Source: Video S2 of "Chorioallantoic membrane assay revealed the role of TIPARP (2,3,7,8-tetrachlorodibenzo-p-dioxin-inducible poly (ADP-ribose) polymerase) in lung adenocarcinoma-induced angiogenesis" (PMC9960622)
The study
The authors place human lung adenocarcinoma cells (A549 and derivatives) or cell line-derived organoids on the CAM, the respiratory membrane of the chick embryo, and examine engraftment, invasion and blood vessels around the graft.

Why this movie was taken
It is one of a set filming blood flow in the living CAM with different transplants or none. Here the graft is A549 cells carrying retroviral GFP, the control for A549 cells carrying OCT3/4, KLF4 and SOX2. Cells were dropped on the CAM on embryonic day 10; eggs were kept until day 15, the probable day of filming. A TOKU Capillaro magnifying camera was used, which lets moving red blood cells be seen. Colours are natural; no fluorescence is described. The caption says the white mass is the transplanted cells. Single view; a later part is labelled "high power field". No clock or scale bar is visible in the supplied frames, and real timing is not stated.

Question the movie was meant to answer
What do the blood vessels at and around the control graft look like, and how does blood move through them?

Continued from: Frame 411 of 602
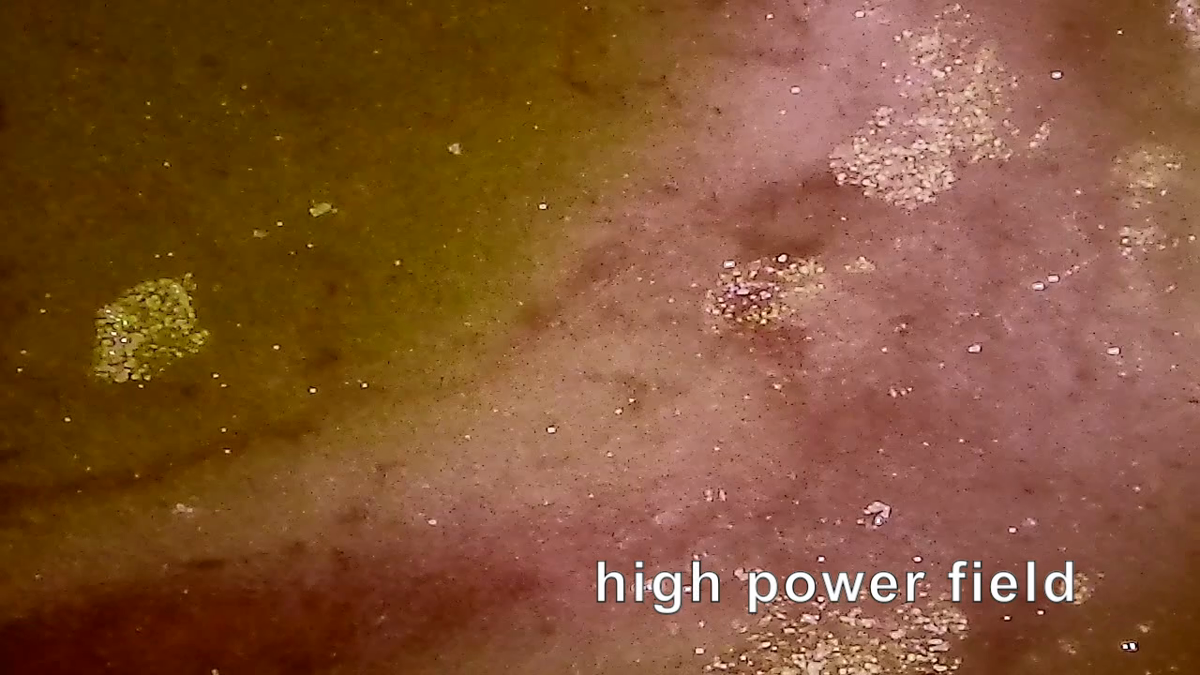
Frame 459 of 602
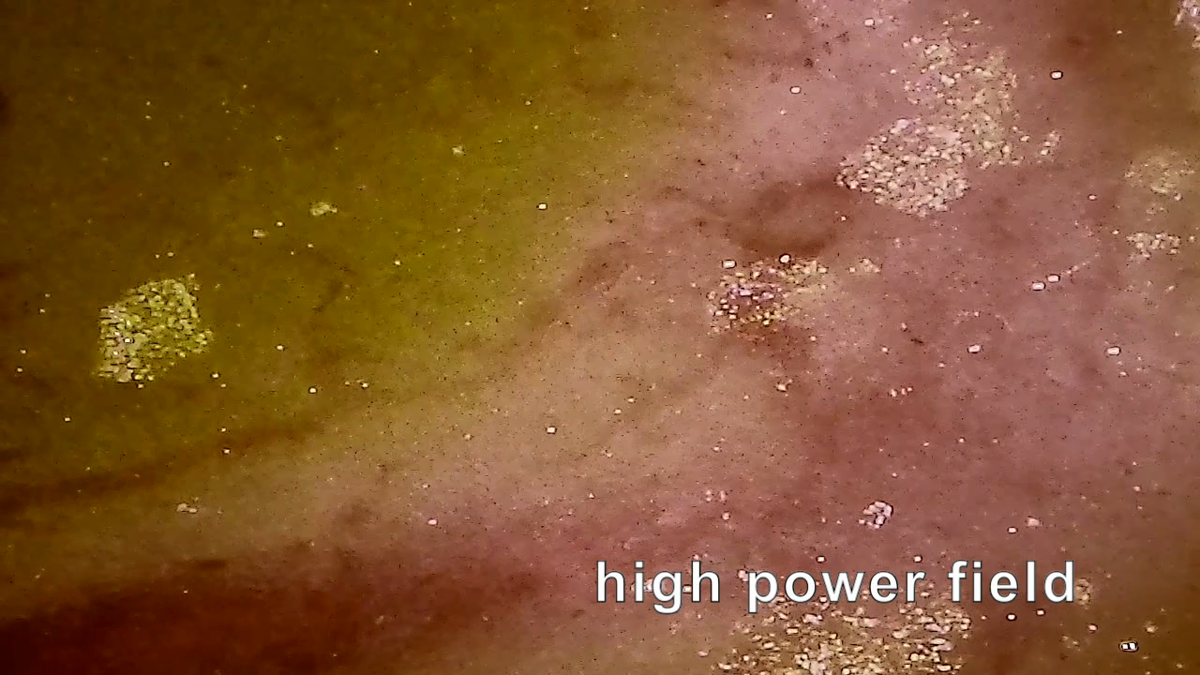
The host bed beside the graft keeps a steady throughput. The edge vessel carries red-cell patterns inward at the speed seen before, the curved branch in the band still carries them out toward the broad vessel, and a thin, bent branch in the darker membrane beyond the edge vessel carries a pattern along its length too. Its coming and going is at least partly the passage of red cells and plasma gaps, the normal appearance of flow in a vessel only a few cells wide.

The small dark patch between the grainy clusters now looks more like a curved host vessel than pooled blood. By the end it resolves into a dark arc around a paler centre, with a fine dark line running from it toward the edge vessel. A bend or loop of a blood-filled vessel would look like this, whereas a pool should be dark throughout; a fold in the membrane remains possible, and no flow can be followed in the arc itself.

The largest cluster slides on toward the graft, about three times as far as the arc and the other clusters, which again fits loose material on a wet surface. The broad vessel stays filled.

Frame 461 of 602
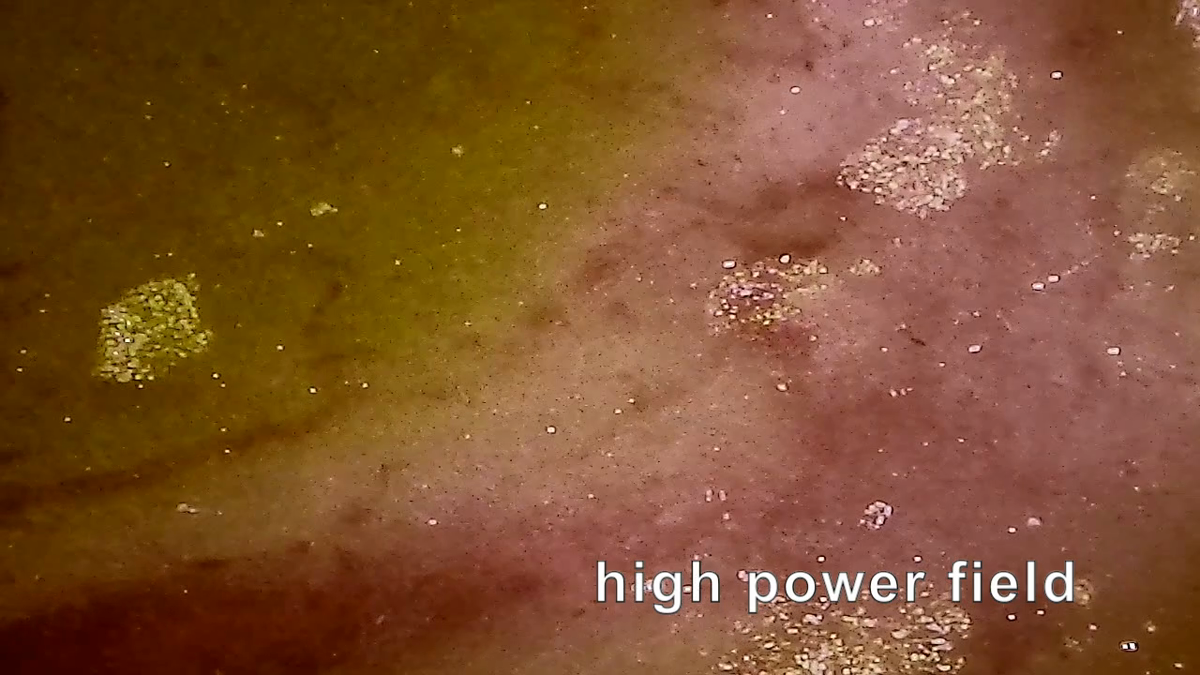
The host circulation shows no real change over these two frames. The curved vessel-like patch loses its clear arc and returns to a flatter, blurred band. At the same moment, the fine line leading from it, the upper part of the edge vessel and the faint branch in the darker membrane all fade. Blood draining from a vessel should leave as a front or gap passing along it, and would be unlikely to clear several separate vessels together this quickly. The whole view darkens in the same step, so a change of camera exposure, with some loss of fine detail from video compression, explains it better.

The tissue and clusters do not move while the arc fades, so the membrane did not tilt. The loop and its connecting line should be treated as tentative: the dark lower rim persists, but the paler centre does not stay distinct. The broad vessel remains filled. Two frames are too few to measure flow, but the vessels that carried moving blood just before show no sign of stopping.

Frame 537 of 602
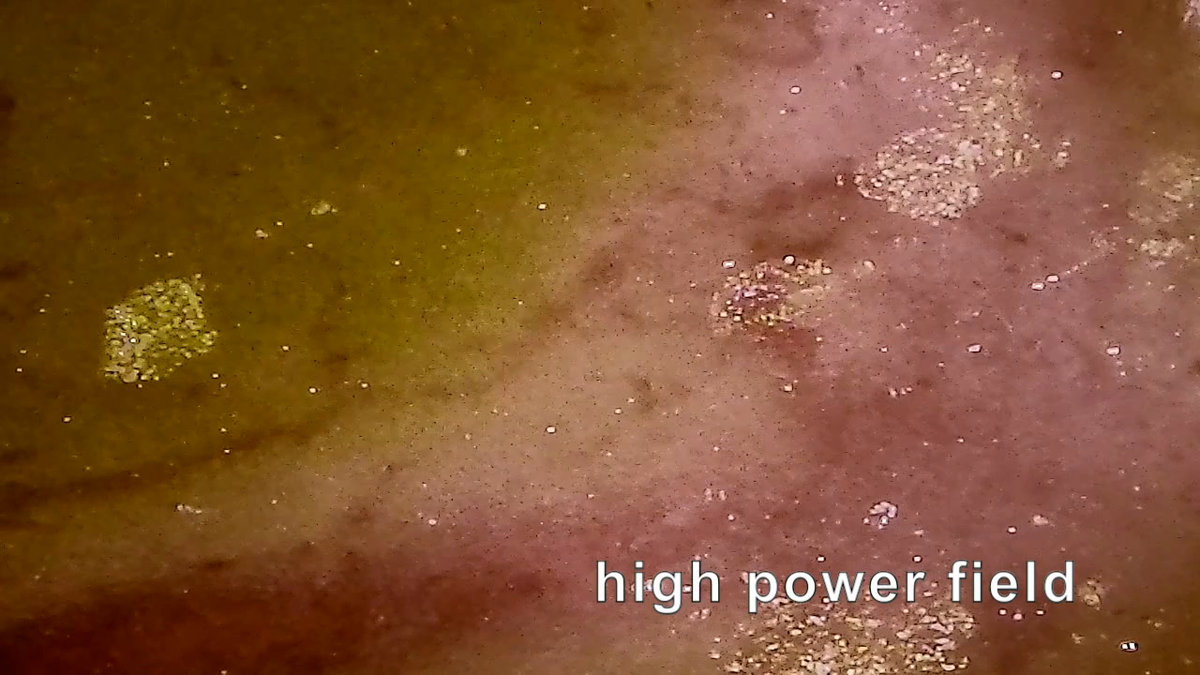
Blood continues to pass through the small host vessels here. In the edge vessel the red-cell pattern still moves inward toward the reddish band, and in the curved branch inside the band it still moves out toward the broad vessel, at about the speeds seen earlier. This opposed pair, holding its directions, is the best evidence that the plexus beside the graft is being fed and drained.

The small dark smudges in the diffusely red membrane are a different thing. They do not flicker at random but stream on smooth, nearly parallel curves toward the graft, alongside the sliding cluster and faster than it. Cells in a capillary mesh would be expected to zigzag around the tissue between the vessels, and these keep to no vessel path, so they are more likely particles in the surface film than red cells.

The curved dark arc and the fine line joining it to the edge vessel return in about the same place, which favours a persistent vessel bend. The clusters and vessels creep together slightly toward the graft, and the largest cluster creeps further. The broad vessel stays filled, and no bleeding or dilation appears.

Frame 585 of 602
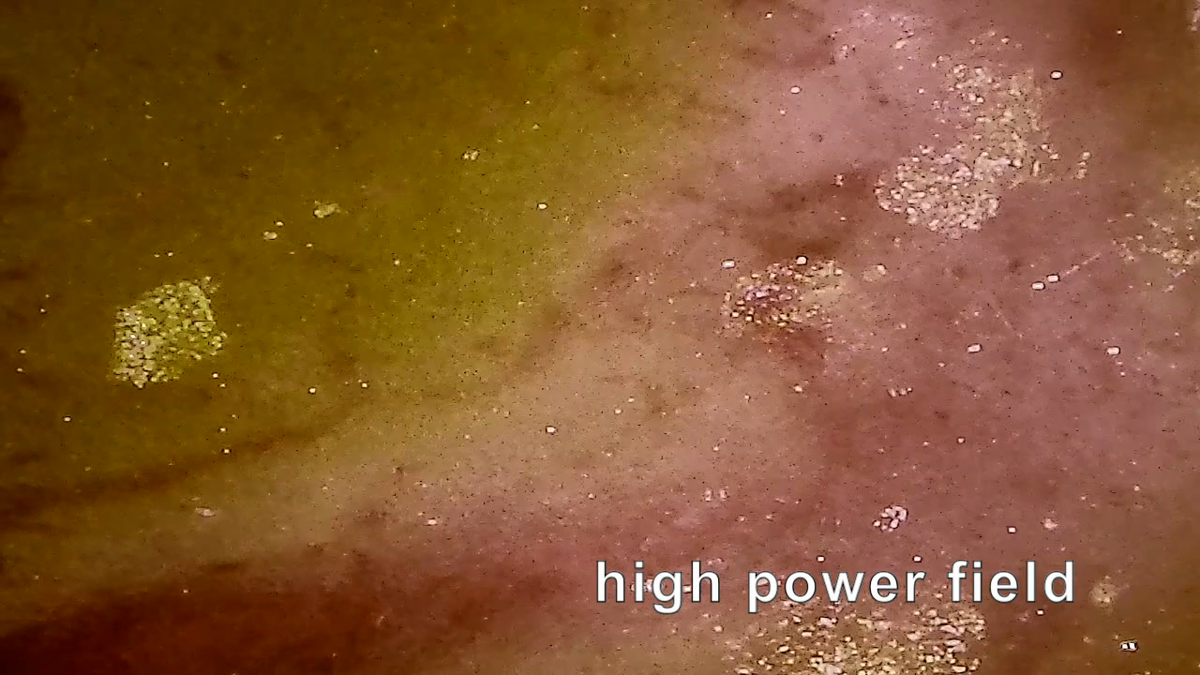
The host membrane makes one quick movement early in this interval, without a visible vascular response. The grainy clusters smear briefly into streaks, then sharpen displaced toward the graft, and the edge and broad vessels step the same way by a similar or slightly smaller amount. The isolated specks hold position throughout, as expected if they lie on the optics. An embryo movement, amnion contraction or knock to the egg or camera could cause such a jolt, and the somewhat unequal steps hint that the wet membrane also flexed.

Afterwards the tissue creeps on slowly in the same direction, while the largest cluster slides about twice as far, so it is still moving over the surface. Small dark smudges drift with that surface stream, as before.

Blood flow survives the jolt. Once the view is sharp again, red-cell patterns still run inward along the edge vessel at nearly the earlier speed, and the curved branch still carries them the other way. Both vessels and the broad one stay filled, with no bleeding or dilation.

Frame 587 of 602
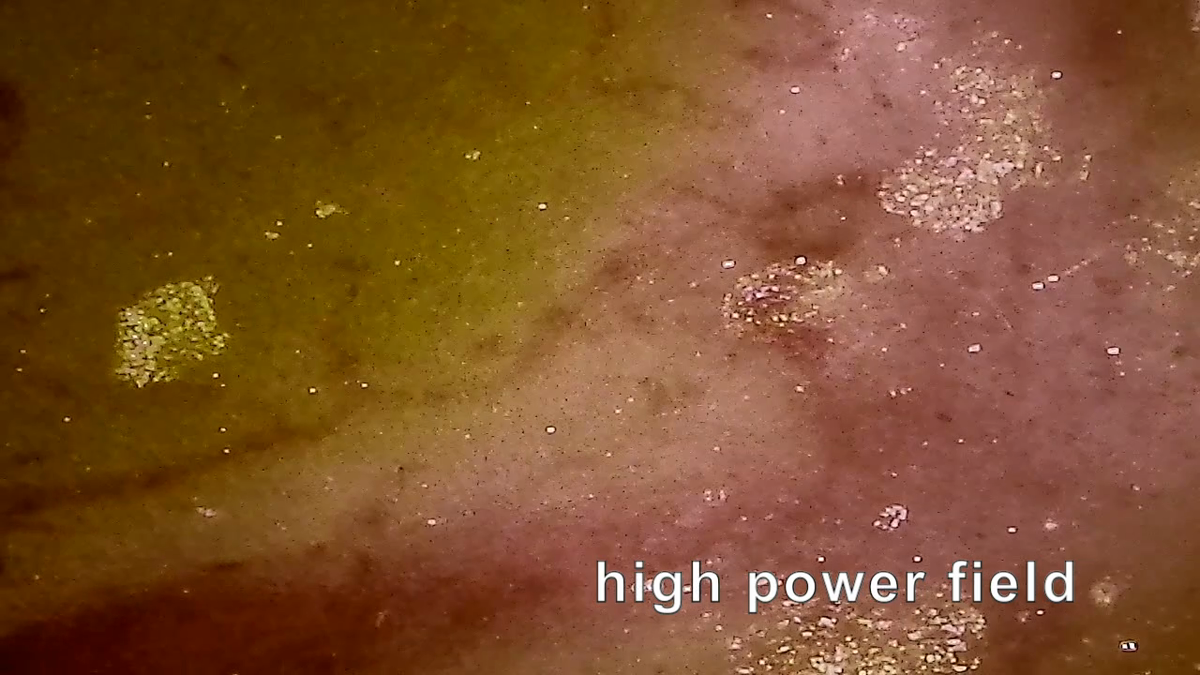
The host membrane shows no new vascular response over these two frames. The dark arc beside the grainy clusters regains its paler centre, and the fine line toward the edge vessel and faint branches in the darker membrane show a little more clearly. The whole view darkens in the same step, as it did when they faded earlier, so exposure and video compression explain this better than blood refilling several vessels at once. The arc's reappearance in the same place again fits a persistent vessel bend.

Several dark smudges over the red plexus can be matched between the two frames, shifting little. That fits their steady drift in the surface film seen over longer stretches, and they should not be counted as red cells. Two frames are too few to measure blood flow, but the edge vessel and broad vessel keep their filling and course, as they did while blood was moving.

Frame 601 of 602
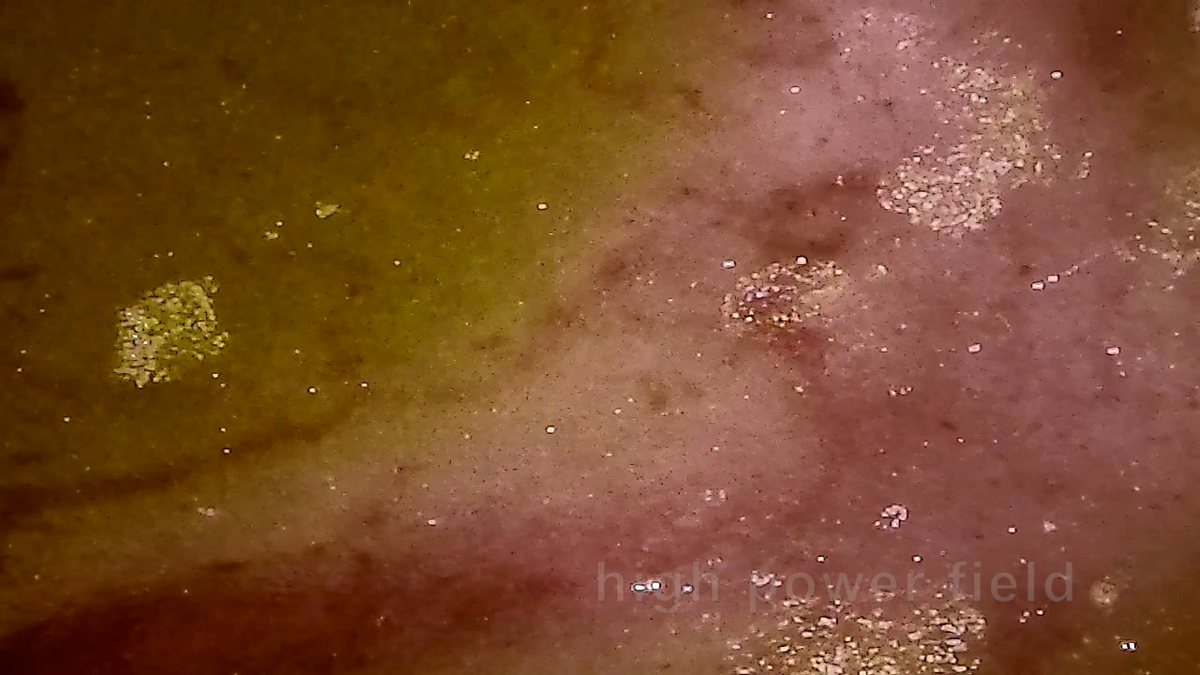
The host bed is still perfused as the recording ends. Red-cell patterns continue inward along the edge vessel at about a quarter to a third of its width per frame, and a hook-shaped fine branch in the darker membrane carries a faster-moving pattern along its bend. That branch and the dark arc look clearest partway through and then soften together, a shared change that points to focus or compression, but the pattern travelling inside the branch shows it is a real, open vessel.

One dark smudge over the red plexus can be recognised throughout and creeps slightly. It follows no vessel and moves far more slowly than the blood, so it is more likely a surface particle than a red cell.

The broad vessel and edge vessel stay filled, without bleeding or dilation. The view therefore ends with a stable host bed beside the control graft in which small vessels carry blood. Whether blood also passes through the A549 mass, which lies outside this view, is not shown.

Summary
The chorioallantoic membrane exchanges gas through a dense capillary plexus beneath its epithelium. Allantoic arteries and veins serve it, and the embryo's heart drives the flow. A549 cells grafted here depend on this host bed by diffusion, or on vessels they recruit.

The source gives no real timing, so I use frame numbers. In the low-power view (frames 1–299), broad, blood-filled vessels run toward the pale graft but fade into a reddish-brown zone just outside it. No vessel network shows in the mass. A thin, beaded vessel beside it carries red-cell clumps toward the graft throughout, at about a third of its width per frame early and a fifth late, without narrowing. Other small vessels nearby also carry blood that way.

The high-power view (frames 301–601) shows the blood-tinged band beside the graft, with the mass outside the field. A vessel along the band's edge carries blood inward at a steady speed, while a curved branch inside the band carries it out toward the broad vessel. The membrane shifts quickly near frames 397–407 and 545–549 without interrupting this. Specks, smudges and one flake raft drift toward the graft over the tissue, probably on a surface film. No new bleeding or dilation appears.

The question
The movie answers much of it. Frames 1 and 231 show host vessels, broad and fine, approaching the control graft, with no discernible network inside it. Opaque tissue could hide deeper vessels, so this does not show that the graft lacks them.

Blood moves in the small vessels at and beside the graft, and its direction can be read: toward the graft in the thin vessel (frames 3–299) and the edge vessel (301–601), and away, toward the broad vessel, in the curved branch. This fits a fed and drained plexus, though which vessels are arterioles or venules is inferred. Speed is known only relative to vessel width. Flow in the broad vessels cannot be read because they are evenly filled, and flow within the graft is not shown.

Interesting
1. Beside the graft, the membrane forms a hazy, reddish band in which broad vessels lose their margins (frames 1, 403). The companion film of an ungrafted membrane shows sharp-edged vessels and no such band, but that is one egg. Laryngeal tumour implants thicken the membrane and add vessels (PMC4619851), so thickening is plausible; oedema or a fold could also do it. I am moderately sure the tissue is altered, but not that A549 cells caused it. Compare sham grafts, and section the band with endothelial, leukocyte and human-cell markers.

2. A dark patch borders the graft and neither moves nor changes outline (frames 1–299). It may be an old clot, from grafting injury or fragile vessels, or pooled blood. Confidence is low to moderate. Daily imaging from grafting, with fibrin and iron staining, would date it; an injected intravascular dye would show whether it is perfused.

3. Surface material streams toward the graft: flakes and specks at low power, and a grainy raft and dark smudges at high power, the raft moving well over twice as far as the vessels beneath (frames 301–601). The stream is clear; what drives it is not, though a sloping or drying fluid film is likely. The grains may be shed or keratinising epithelium, a change linked to an altered gas environment and seen under tumour implants (PMC4619851), or dried debris. Test with keratin staining and gentle rinsing. The drift matters because smudges can be mistaken for red cells.

